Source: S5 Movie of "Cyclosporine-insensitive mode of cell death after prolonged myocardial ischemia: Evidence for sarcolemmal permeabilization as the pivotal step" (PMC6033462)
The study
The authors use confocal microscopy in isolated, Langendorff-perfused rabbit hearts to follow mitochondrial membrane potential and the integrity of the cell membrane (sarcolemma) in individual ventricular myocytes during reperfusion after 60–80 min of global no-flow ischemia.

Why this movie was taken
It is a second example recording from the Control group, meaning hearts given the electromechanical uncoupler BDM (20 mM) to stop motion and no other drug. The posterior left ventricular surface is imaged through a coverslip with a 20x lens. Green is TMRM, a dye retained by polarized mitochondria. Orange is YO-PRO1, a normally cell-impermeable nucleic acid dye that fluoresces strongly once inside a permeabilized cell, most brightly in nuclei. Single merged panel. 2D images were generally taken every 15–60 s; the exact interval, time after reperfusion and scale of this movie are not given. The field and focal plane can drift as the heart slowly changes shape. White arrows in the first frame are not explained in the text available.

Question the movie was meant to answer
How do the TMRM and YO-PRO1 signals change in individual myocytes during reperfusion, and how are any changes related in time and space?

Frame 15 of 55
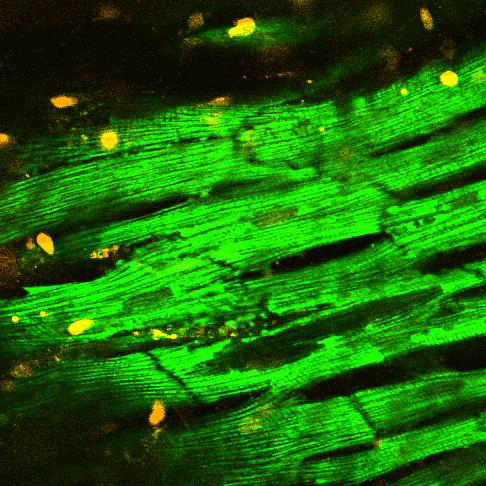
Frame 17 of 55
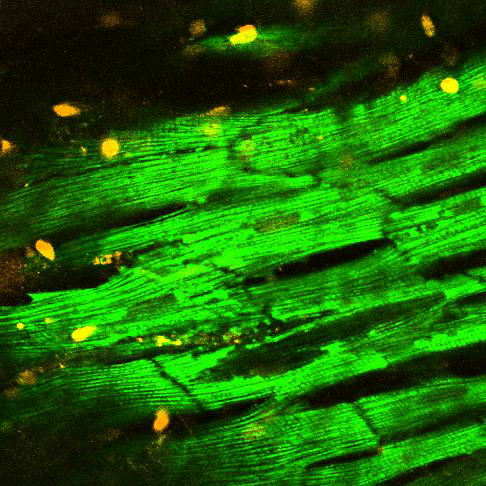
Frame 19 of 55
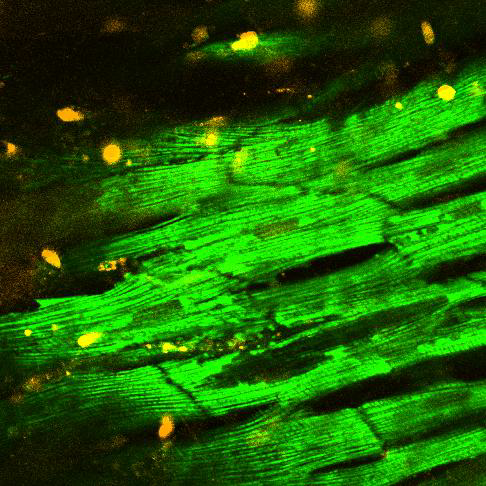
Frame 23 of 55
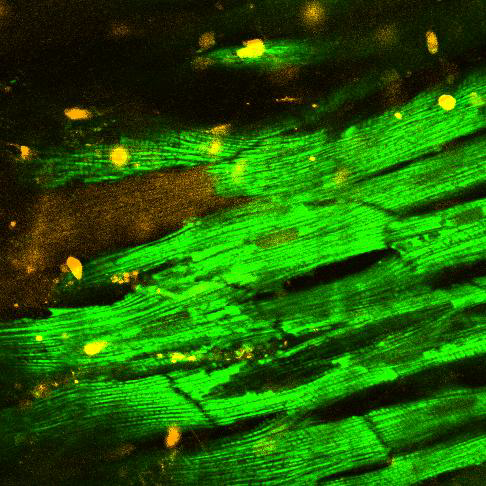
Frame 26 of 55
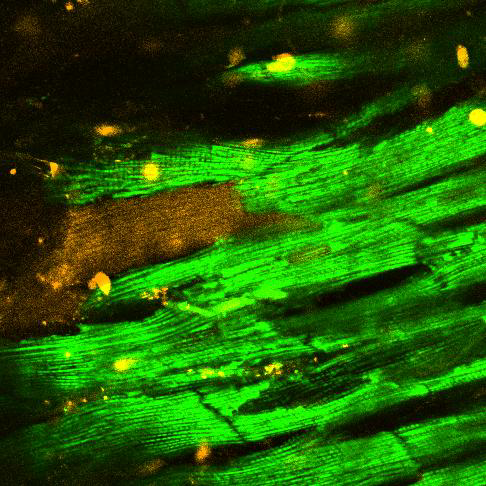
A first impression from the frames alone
YO-PRO1 enters the stretch near the border while its mitochondria are still polarized, ahead of the depolarization front. Depolarization starts at the far end without detectable YO-PRO1. The haze then appears along nearly the whole cell within about one frame, including where TMRM rows are still bright, and in frame 22 it looks at least as strong toward the border as at the far end. The order of the two failures therefore differs between the two ends of one cell, and the leak does not simply trail the front. The breach could be remote with fast cytoplasmic diffusion, or it could lie near the border end. It could also have preceded the wave below detection, because the dye must enter and bind.

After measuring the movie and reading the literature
Leak dye reaches still-charged end of dying cell
In one dying heart muscle cell, mitochondrial voltage was lost as a wave taking about four minutes along the visible length, while a leak-reporting dye became detectable along that length within about a minute or so, so at the last end to fail the dye was present before the voltage was lost.

This rests on one cell, at about one frame per minute, in merged 2D images. Raw-channel unmixing and 3D imaging, which the claim about entry site needs, could not be run.

A myocyte at the left of the field loses mitochondrial voltage as a wave from its left end to its stepped right border. A YO-PRO1 haze covers the visible cell before the wave finishes, including rows still bright with TMRM.

In eight segments, TMRM half-loss moves from frame 17.3 to 21.6, while YO-PRO1 reaches 20% of its frame-25 level between 18.9 and 20.2. S7 Fig, showing the same cell, gives about one minute per frame. Dye therefore appears about two minutes after voltage loss at the far end and about two minutes before it at the border. It leads in 2 of 8 segments and trails or ties in 6; with a fixed threshold it leads in 4. The haze does not simply trail the front, but over most of the cell it is not ahead of it either, and the paper's cell average puts voltage loss slightly first.

Spillover does not explain it. Bright polarized tissue stays at red 33-35, while the brightest border pixels reach 48, 56 and 78 in frames 19-21, and red rises when TMRM vanishes. An oblique front in depth is not excluded.

Evidence on the entry site is mixed. For a border breach: the border is earliest by fixed threshold and ahead in fractional rise by frames 21-22. Against: it is not earliest at 20%, the differences are within tracking error, and the brightness gradient reverses after the focal plane shifts. I favour near-uniform onset, by fast spread or entry all along the cell, with a depolarization wave of about 14 um per minute. The mid-cell lag fits this imperfectly. Cause and direction between leak and depolarization are untested. The far-end order is less secure, because that end is dimmer from the start.

Dye over still-bright TMRM appears in 2 of 2 other event movies, S2 and S3. Whether order reverses along those cells was not measured. In the H2O2 movie, by eye, depolarization occurs without cell-wide dye.

The source paper already says the main thing: Fig 1's legend describes uptake while most of the cell is polarized; Fig 4E, S4 and S7 show this cell; the Discussion leaves open uniform or end entry and sees no convincing dye propagation. Only the segment timing is added. Searches surfaced no closer study. Interest is low.

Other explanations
1. A breach at or near the border end (alone or with a far-end one). For: earliest by fixed threshold (18.6); fractional rise ahead in frames 21-22; the segment just behind the front lower than the border in frame 21. Against: 20% time not earlier (19.5); threshold difference within tracking error; brightness gradient reverses after the plane shift. About 17%.
2. Out-of-focus light from depolarized cytoplasm above or below the plane (oblique front). For: 2D with drift. Against: red over polarized rows equals or exceeds red behind the front. About 10%, not excluded.
3. TMRM bleed-through or display cross-talk. Against: neighbour red flat at 33-35, and red rises when TMRM goes. About 10% of border pixels are clipped, so exact unmixing is impossible. About 3%.
4. Focus drift lowering far-end TMRM early. That end is dimmer from the start, so 'depolarization before leak' there is less secure; S7 Fig treats it as a real wave. This could affect the far end only.

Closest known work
Nearest: PMC6033462 (source, opened). Same cell and wave, dye over polarized mitochondria stated for another cell, and uniform-or-end entry already raised. What is left as new is only the segment timing in one cell.
PMC6207786 (opened by keyword): two-photon TMRE loss in reperfused rat heart; no membrane-leak dye or within-cell front in the passages read.
PMC4648198 (opened by keyword): TMRM loss and PI death in isolated cells; no in-tissue spatial order in the passages read.
Matsumoto-Ida 2006 (not opened): cited by the source for earlier propagation along a cell.

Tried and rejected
Phase correlation failed on some patches near the moving front, so the strip was hand-placed and tested with shifts. The box on the cell below drifted into other tissue and the 'adjoining cell' control contained bright nuclei; both were dropped as controls, although their red values rose (24 to 50, and 37 up to 107). Frame-22 brightness was not accepted as locating the entry site. Not run: segment timing in S2 and S3; any 3D or raw-channel test.

